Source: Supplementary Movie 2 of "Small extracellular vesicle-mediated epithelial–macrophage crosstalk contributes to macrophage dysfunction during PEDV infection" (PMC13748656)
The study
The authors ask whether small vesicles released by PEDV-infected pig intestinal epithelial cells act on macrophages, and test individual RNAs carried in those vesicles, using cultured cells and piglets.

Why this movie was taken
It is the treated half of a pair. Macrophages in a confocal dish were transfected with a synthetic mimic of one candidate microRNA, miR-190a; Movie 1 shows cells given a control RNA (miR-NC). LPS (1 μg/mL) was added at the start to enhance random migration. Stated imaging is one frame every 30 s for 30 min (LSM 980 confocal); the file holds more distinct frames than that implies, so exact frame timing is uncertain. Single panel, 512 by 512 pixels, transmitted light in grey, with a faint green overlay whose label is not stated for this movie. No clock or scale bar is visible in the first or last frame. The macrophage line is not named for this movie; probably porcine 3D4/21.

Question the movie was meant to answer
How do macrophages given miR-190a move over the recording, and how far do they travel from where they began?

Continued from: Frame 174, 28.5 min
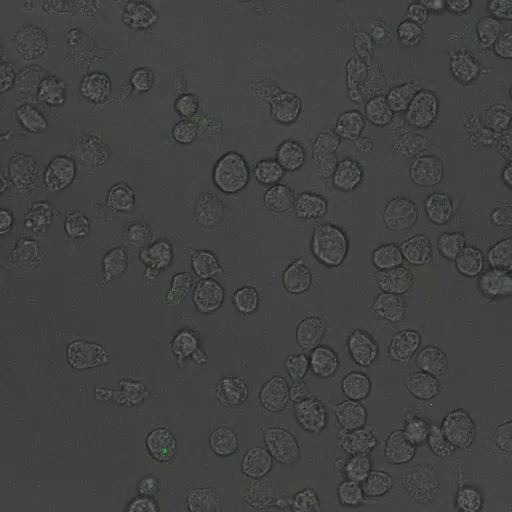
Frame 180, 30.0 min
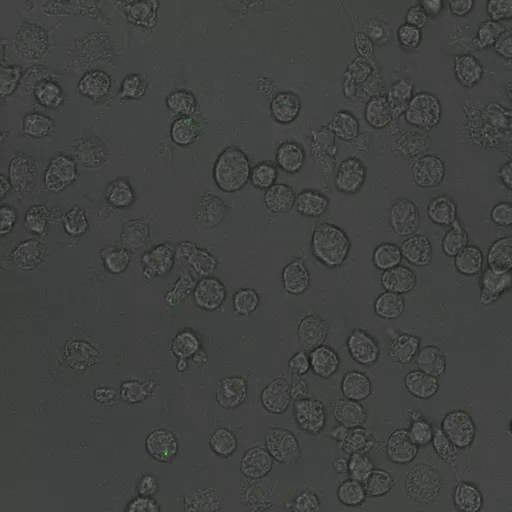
The macrophages reach the same end states as at 14.9 min, so these are two showings of one recording; with 60 frames at 30 s in each, rates read from these labels are about twofold too fast.

In the stacked pair, the fluorescent-speckled patch shrinks toward the lower cell and ends against its edge, so it was a still-attached margin reeled in by contraction rather than shed material, as my 28.5 min note allowed. Below the centre-left clump, a cell first sends out a small process, then its body flattens and stretches into it, fitting actin-driven protrusion followed by cytoplasm. The top-centre cell draws back its bulge and rounds up beside a small granular remnant, so its re-entry did not last. A left-hand two-lobed cell loses its visible neck and looks like two bodies. The smaller one also lay almost apart at the opening, so an unseen thin bridge or an older fragment is likelier than fresh pinching off.

These macrophages are active but rarely sustain one front: tracked bodies end a median of about 0.3 of a diameter from their origins. Whether miR-190a restrains or promotes travel needs tracks compared with miR-NC.

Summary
Crawling macrophages must coordinate actin-driven protrusion, adhesion and myosin-driven rear contraction; molecular roles here are inferred from shape. The notes cover one recording shown twice: label times 0–14.9 min in transmitted light, then 15.1–30.0 min with fluorescence overlaid. Each pass has 60 frames, 30 min at the stated 30 s, so label intervals are about half of real ones.

Most cells begin compact and unpolarized (0.0 min). From 2 to 7 min they spread, retract and re-aim edges while most bodies stay nearly in place; one left-hand cell steps 0.6 of a diameter by 3.8 min. By 8.1 min several grow a single process, but most withdraw it by 9.8 min. Between 11.6 and 14.9 min contacts form and break, some flat patches gather into bounded cells, and a right-edge cell that had drawn in spreads again. The repeat (15.1–30.0 min) shows some bodies following a protrusion, while other apparent steps prove to be spreading or constricted cells regathering. The system switches on and off the parts of migration, rarely sustaining one front.

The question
In this movie, macrophages given miR-190a are active at their edges but travel little. In tracks of 70 cells, bodies end a median of about 0.3 of a cell diameter from their origins and about one in ten moves a diameter or more. The two largest cells and the four-cell right-hand chain stay within half a diameter; the top-centre cell shifts by about 0.6. One of the far movers is the rounded, out-of-focus cell in the crowded lower cluster, which may have been carried rather than crawled.

In the miR-NC movie, tracked the same way (81 cells), median net travel is similar, also about 0.3 of a diameter, with no clear difference. Paths sampled every 2 min are shorter there (about 20 against 29 pixels), and only one track ends more than a diameter away. The miR-NC cells also carry more long processes at the start. Nothing here suggests that miR-190a restrains movement; if anything its cells wander more without getting much farther. This is one field per treatment, with different contrast and crowding and no scale bar, so replicate dishes are needed before a miR-190a effect is claimed.

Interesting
1. Fluorescence is distinct in only a few cells (15.1, 21.9, 30.0 min), and one spot stays with its cell throughout. If it reports labelled mimic, it could be endosomal cargo and uptake may be uneven. The miR-NC movie has dimmer specks too, so the signal is not peculiar to miR-190a. Retention is clear, but label and location are unknown. Endosome co-staining, and target knockdown related to each cell's track, would test this.

2. One macrophage carries a rounded knob that enlarges, looks granular and outlasts an ordinary bleb, which is drawn back over 1–2 min in other cells (PMC4632591) (8.1, 21.9 min), with two small bodies beside the cell at 30.0 min. It could be a cytoplasm-filled lobe, a fragment or early injury. Persistence is clear, cause uncertain. Actin and membrane reporters, annexin V and a viability dye would separate these.

3. The lower cell of the stacked pair draws in from a ragged sheet (24.2 min) to a round body, then its speckled thin margin breaks up and is reeled in (28.5–30.0 min). Adhesion release may lag contraction, limiting persistence. I am moderately sure. Paxillin and F-actin imaging with myosin inhibition, in both treatments, would test it.

